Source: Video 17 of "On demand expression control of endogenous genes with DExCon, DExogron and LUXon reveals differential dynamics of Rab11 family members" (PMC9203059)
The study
The authors use CRISPR knock-in in human A2780 ovarian cancer cells to put fluorescent tags and a doxycycline (dox)-inducible promoter, TRE3GS, at the endogenous genes of the Rab11 family of vesicle-trafficking GTPases. A miniIAA7 degron tag can be added so that auxin (IAA) targets the protein for degradation.

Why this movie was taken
It tests a clone with TRE3GS-miniIAA7-mNeonGreen at Rab11a (green, with degron) and TRE3GS-mCherry at Rab11b (red, no degron). Merged green/red Incucyte images (20x), fluorescence autoscaled. Four panels: top left, dox 250 ng/ml (24 h pre-induced) plus IAA 100 µg/ml; top right, dox 250 ng/ml, no IAA; bottom right, neither drug; bottom left, conventional mNeonGreen-Rab11a/mCherry-Rab11b knock-in under the endogenous promoters, untreated. One frame per 30 min for 49 h; clock printed. Scale bar 200 µm. The file may hold other sections with other conditions or channels; only its first and last frames were checked.

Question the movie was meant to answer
How do the green and red signals behave over time under each treatment, and how do they compare with the conventional knock-in?

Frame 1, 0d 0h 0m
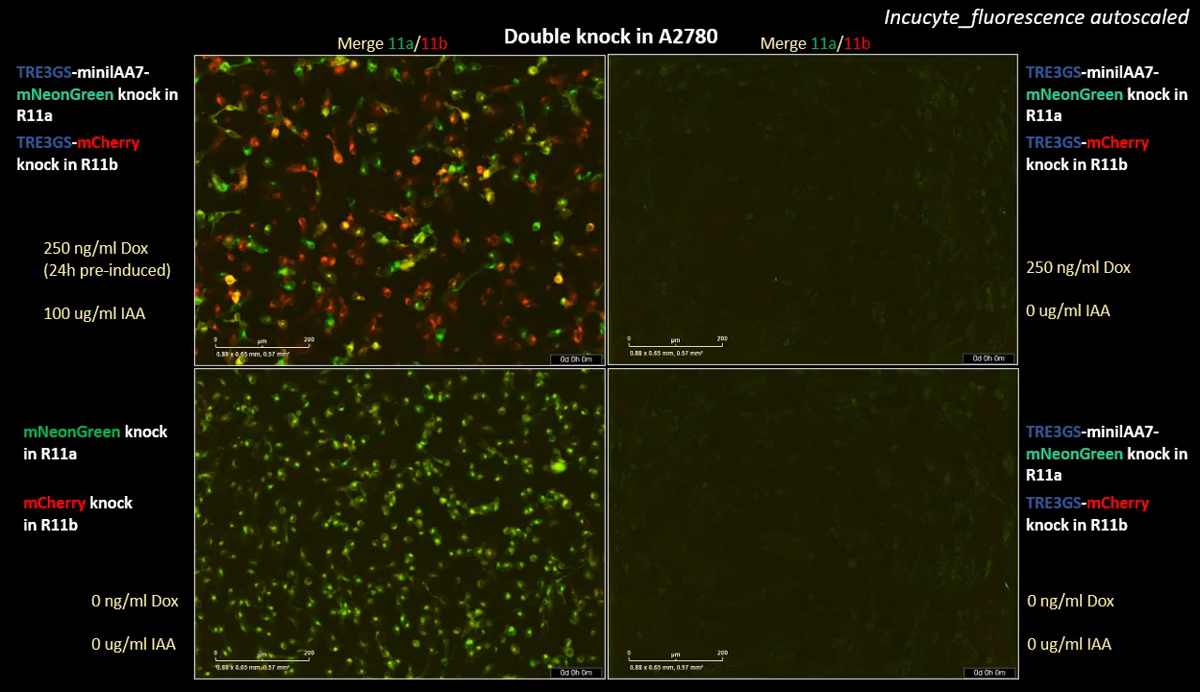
Rab11a and Rab11b are closely related GTPases that cycle between GDP- and GTP-bound states on recycling endosomes, where they recruit effectors that return cargo to the plasma membrane. In the inducible clone, TRE3GS drives both endogenous genes, so their expression should depend on a dox-bound transactivator. Auxin should then bring miniIAA7-tagged Rab11a to an SCF ubiquitin ligase for proteasomal destruction, leaving degron-free Rab11b as the internal control. The experiment asks whether the paralogues can be switched on together and one then removed selectively.

The pre-induced cells already make both proteins, but unevenly: mCherry-Rab11b dominates some cells, mNeonGreen-Rab11a others, and some carry both. The two loci probably respond to dox partly independently in each cell. With mNeonGreen-Rab11a still plentiful, degradation has not visibly cleared it. The dox-only cells are nearly as dark as the undrugged ones, which fits dox having only just been added and little promoter leak; their faint outlines could be autofluorescence or residual expression.

Under the endogenous promoters, conventional knock-in cells express the tags far more uniformly. Their bright spots are mostly 10–15 µm across, the size of a small cell rather than of an endosome cluster, so the cells are probably contracted, as many pre-induced cells also look; handling before imaging is a likely cause. Autoscaling prevents reading absolute protein levels across panels.

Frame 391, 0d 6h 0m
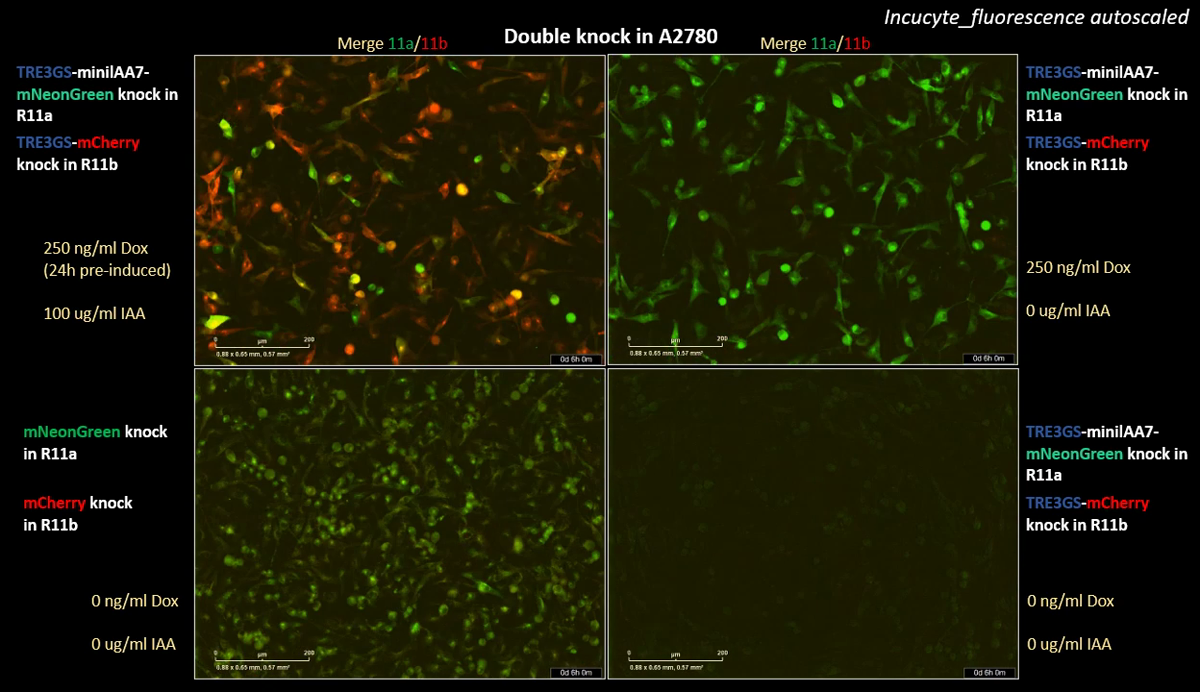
The dox-only cells have switched on Rab11a. mNeonGreen-Rab11a becomes faintly visible at about 3 h, is clear in many cells by 4 h and bright in most by 6 h, while undrugged cells stay dark, so this is induction rather than leak. The lag fits time for transcription, translation and fluorophore maturation. mCherry-Rab11b is not yet evident, perhaps because mCherry is about six times dimmer than mNeonGreen (PMC7001971), though weaker induction or display scaling could hide it.

With auxin, the balance shifts toward Rab11b: strongly Rab11a-dominated cells fall from about 50 at the start to about 20 by 5–6 h, consistent with selective degradation outpacing continued dox-driven synthesis. Part of the fall may be display, because a very bright cell at the edge narrows the mNeonGreen range over the same hours. Clearance is incomplete; the bright holdouts may have too little of the auxin-receptor F-box protein, whose dose limits degradation in other auxin-degron cells (PMC9273210).

The pre-induced cells, initially compact, have begun to spread by 0.5 h and are elongated by 2 h. Conventional knock-in cells also lose their compactness within the first half hour to hour, so this is probably recovery from handling rather than a response to either drug.

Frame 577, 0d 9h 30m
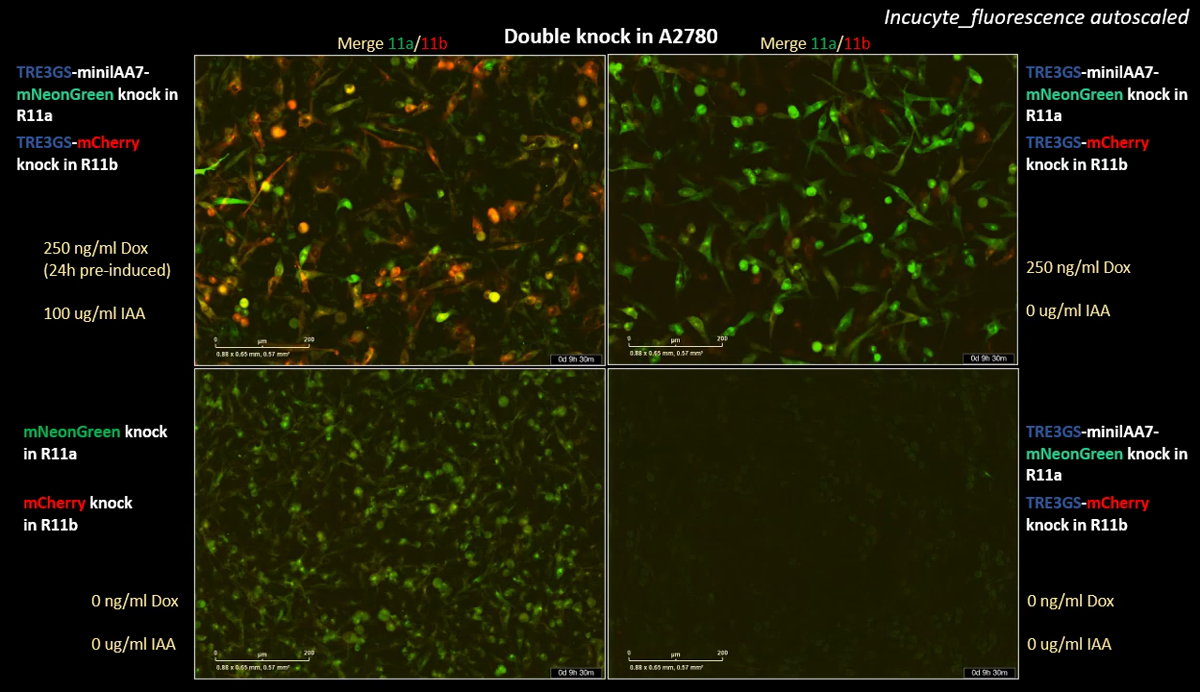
The dox-only cells have now begun to show Rab11b. The first dim mCherry-positive cells appear at about 7–7.5 h, roughly 4 h after Rab11a, and by 9.5 h they and a few mixed cells are scattered among the mNeonGreen-Rab11a cells. This is delay, not failed induction. mCherry matures in about 15 min against 10 min for mNeonGreen but is about six times dimmer (PMC7001971), so low brightness explains the lag better than slow maturation. In another clone of this study with both tags on Rab11b, mNeonGreen also appears hours before mCherry, so the Rab11b locus need not be slow. Some of these cells look mainly Rab11b-positive, so the cell-to-cell imbalance already seen in the pre-induced population seems to arise early in induction.

With auxin, the loss of Rab11a has not visibly progressed. Rab11b-rich cells still sit beside bright Rab11a-positive ones, and from about 8 h the mixture looks less Rab11b-dominated than at 6–7 h. The mNeonGreen background rises at the same time, so a widening display range probably explains much of this; degradation may also be balanced by continued dox-driven synthesis, with resistant cells persisting.

Undrugged cells remain essentially dark, and the conventional knock-in keeps its steady, uniform expression, as expected from endogenous promoters.

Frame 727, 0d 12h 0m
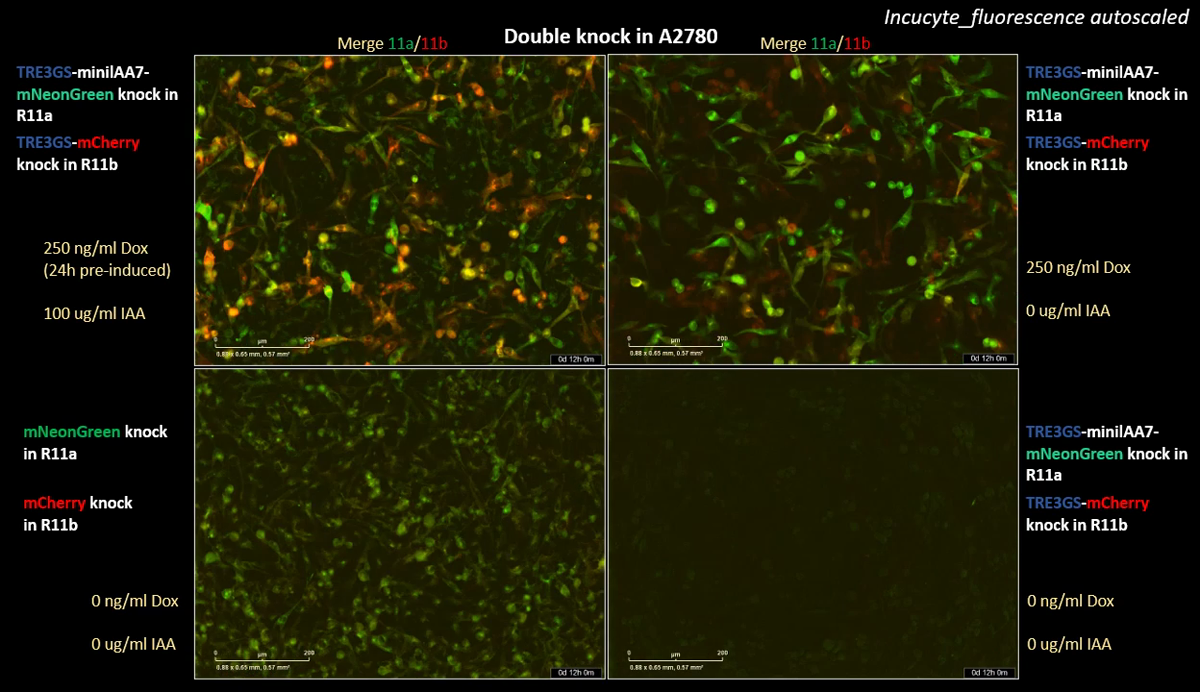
Rab11b is catching up in the dox-only cells. At 9.5 h only a few dim mCherry-positive cells were present; by 12 h they are scattered throughout, some Rab11b-dominated and others carrying both paralogues, while many remain mainly Rab11a-positive. The gradual rise supports delayed detection of Rab11b rather than failed induction. Because separate Rab11a-rich and Rab11b-rich cells persist as the signal builds, mCherry maturation alone probably doesn't explain the imbalance; differences in promoter activity or edited-allele number between cells are plausible.

With auxin, Rab11a is still not progressively lost. One strongly mNeonGreen-positive cell stays bright while it spreads and moves over about 2.5 h, so it is probably escaping degradation or resynthesising Rab11a as fast as it is destroyed. Many weakly Rab11a-positive cells become visible from about 10.5 h, but so abruptly that display rescaling is likelier than recovery.

Undrugged cells remain dark, and conventional knock-in cells keep their uniform expression.

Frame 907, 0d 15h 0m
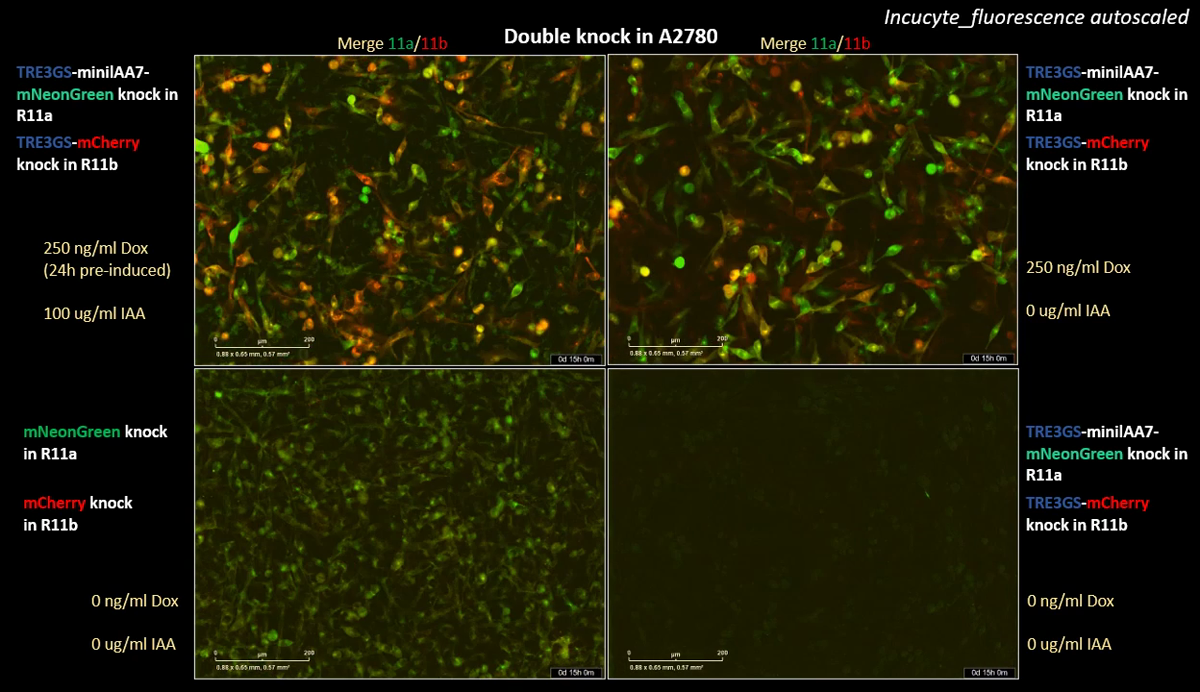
Dox-only cells are increasingly making both paralogues. Between 12 and 15 h, more mNeonGreen-Rab11a cells acquire detectable mCherry-Rab11b, and several strongly double-positive or Rab11b-rich cells appear, so the population moves toward the mixed state of the pre-induced cells. Mean mCherry signal rises by about half while mNeonGreen rises little. Some cells still favour one paralogue, so dim mCherry crossing the detection limit may explain part of the shift but probably not the lasting cell-to-cell imbalance.

With auxin, one strongly Rab11a-positive cell is rounded by 13.5 h, stays round through 14.5 h, and is replaced by two adjacent, similarly bright round cells at 15 h. This is most likely mitosis, with both daughters inheriting Rab11a. Rounding concentrates signal and can exaggerate brightness, but the cell evidently kept abundant Rab11a despite auxin and could still divide. If the daughters stay bright, a heritable weakness in degradation would be plausible. Elsewhere Rab11a shows no further sustained loss.

Undrugged cells stay dark and conventional knock-in expression stays steady.

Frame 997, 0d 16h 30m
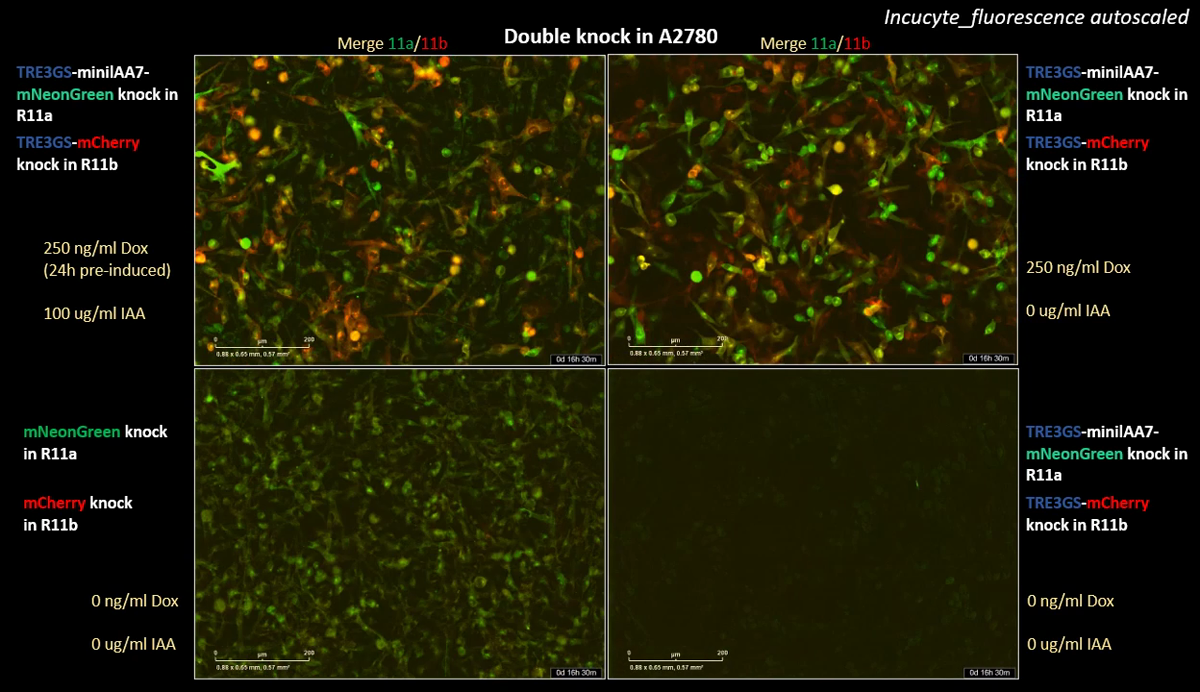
Under auxin, Rab11a-rich cells keep both their protein and their normal behaviour. The two presumed daughters are still Rab11a-positive at 15.5 h. By 16.5 h one is still compact while the other appears to be flattening into a thin process, which supports the mitosis reading. Their apparent dimming is probably spreading rather than degradation, and 1.5 h is too short to show a heritable resistance. Two other Rab11a-positive, spindle-shaped cells round up, one by 15.5 h and one by 16.5 h, probably to enter mitosis, though detachment or death is possible until they divide. A very bright cell moves in from the edge and extends branched protrusions, so its high Rab11a reflects escape from degradation in a motile cell, not a dying remnant. Rab11b-rich neighbours persist, with no sustained population-wide shift.

Dox-only cells remain a mixture of Rab11a-rich, Rab11b-rich and double-positive cells, and both paralogues are still accumulating: mean mCherry-Rab11b signal rises by about a fifth in 1.5 h and mNeonGreen-Rab11a slightly less. Undrugged cells stay dark and conventional knock-in cells stay steady.

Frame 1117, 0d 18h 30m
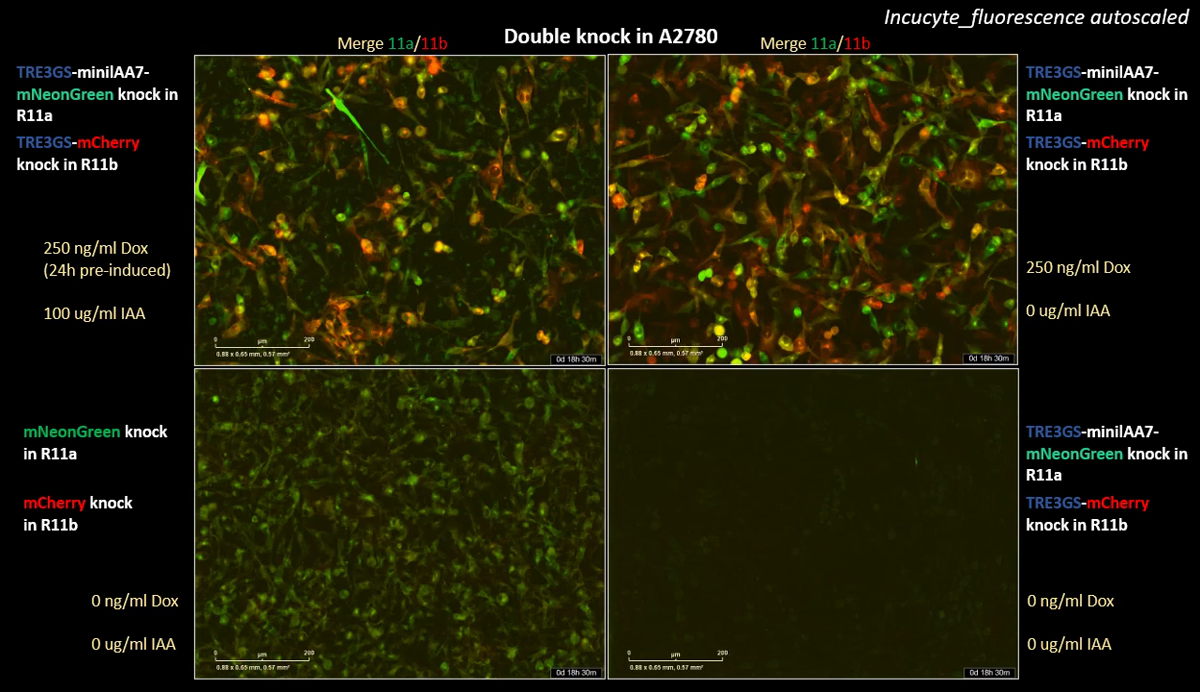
Auxin still leaves a few cells with abundant Rab11a, and these cells remain active. One Rab11a-rich cell narrows from a broad-fronted shape at 16.5 h into a spindle with a trailing-type process, about 200 µm end to end by 18–18.5 h. It stays intensely mNeonGreen-positive throughout; the apparent brightening is probably partly from its narrowing and thickening, so it need not mean new synthesis. The bright branched cell pulls its protrusions in and moves back out of the field. Of the two cells that had rounded, one is followed at 17 h by two smaller Rab11a-positive cells nearby, consistent with division, though half-hour sampling leaves this tentative; the other's fate is unclear. Most neighbours remain dimmer or Rab11b-rich, so escape is a minority behaviour.

Dox-only cells show somewhat more Rab11b, with more Rab11b-rich and double-positive cells beside persistent Rab11a-rich ones. Several bright round pairs suggest continued proliferation. Undrugged cells stay dark and conventional knock-in cells stay steady.

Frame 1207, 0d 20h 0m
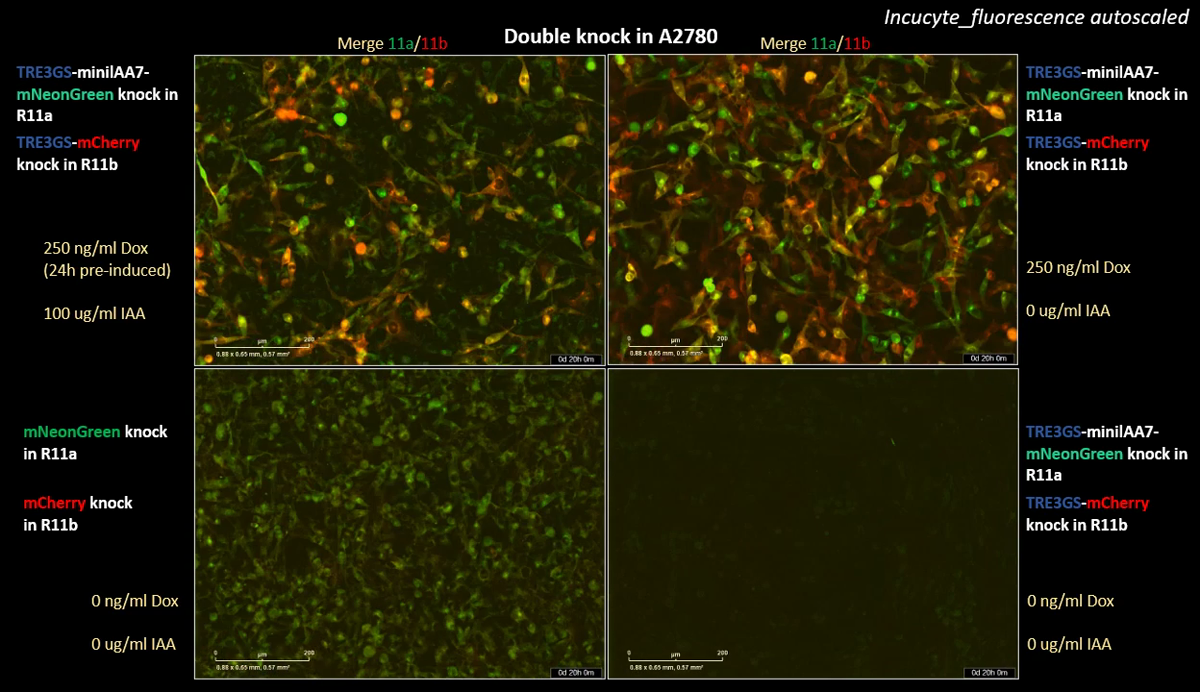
The most strongly Rab11a-positive cell under auxin has withdrawn its long process and rounded up. It is about 200 µm long at 18.5 h, clearly shorter by 19 h and a smooth, compact ball by 19.5 h, and it is still round and undivided at 20 h. This is probably mitotic rounding, in which cells generally loosen their adhesions and stiffen their actomyosin cortex. The intact outline argues against overt fragmentation, but detachment or early death stays possible until daughters appear. The cell keeps abundant mNeonGreen-Rab11a throughout, so its escape from degradation outlasts the shape change. The bright cell at the edge extends back into the field as a long, thin form, still motile and Rab11a-rich.

Rounding is not specific to auxin: among the dox-only cells, one bright, angular to spindle-shaped cell carrying mainly Rab11a also becomes round by 20 h. That population keeps its mixed expression, with Rab11b still creeping upward faster than Rab11a. Undrugged and conventional knock-in cells are unchanged.

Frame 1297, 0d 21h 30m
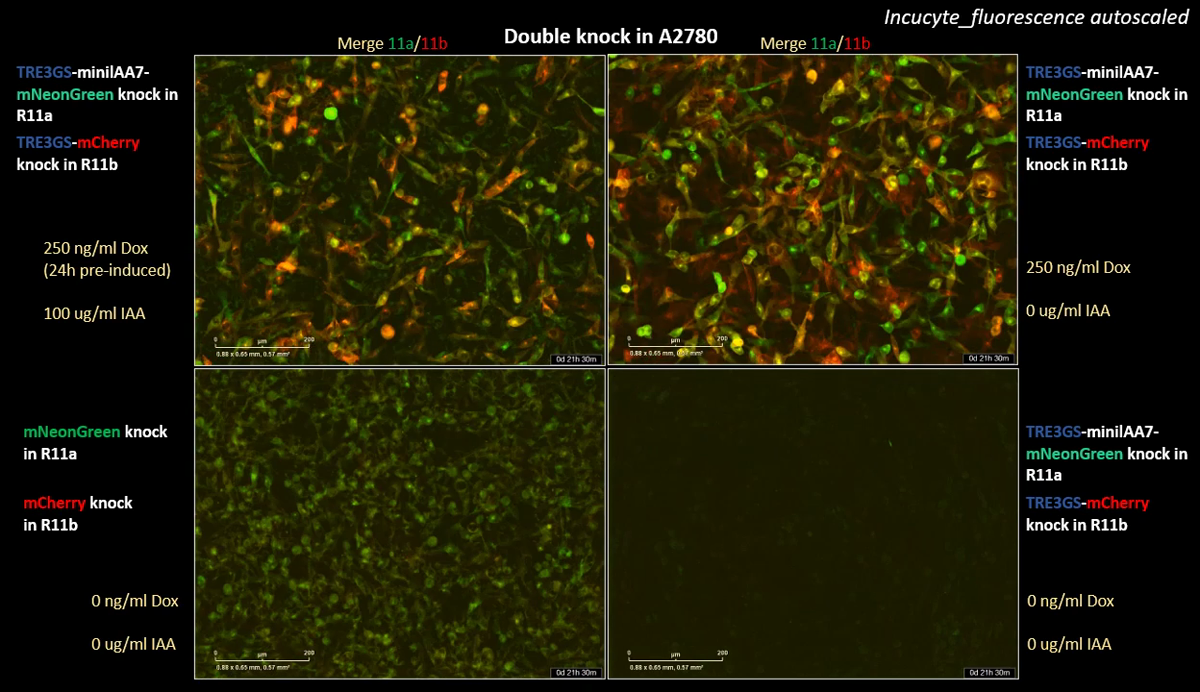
Dox-only cells keep dividing while expressing both paralogues, but not always cleanly. One round, Rab11a-rich cell at 20 h is replaced by three separate-looking, similarly bright round bodies at 20.5 h. They draw back into one tight cluster by 21 h and a two-lobed mass by 21.5 h. This looks like a three-way, multipolar division whose daughters did not move apart, possibly because cytokinesis is failing; chromatin would be needed to confirm it. A second round cell nearby elongates and pinches into a pair by about 21 h, as expected for ordinary mitosis, so rounding here usually means division. The wider mix of Rab11a-rich, Rab11b-rich and double-positive cells shows no clear shift in balance.

Under auxin, the intensely Rab11a-positive ball has still not divided at 21.5 h, about 2 h after rounding. Slow mitosis remains possible, but a mitotic delay, detachment or early death is now more plausible than before. One cell cannot tie this to auxin. Its persistent mNeonGreen-Rab11a still indicates escape from degradation. Nearby, a branched Rab11b-rich cell appears to narrow into a thick spindle, so cells there remain motile.

Undrugged and conventional knock-in cells are unchanged.

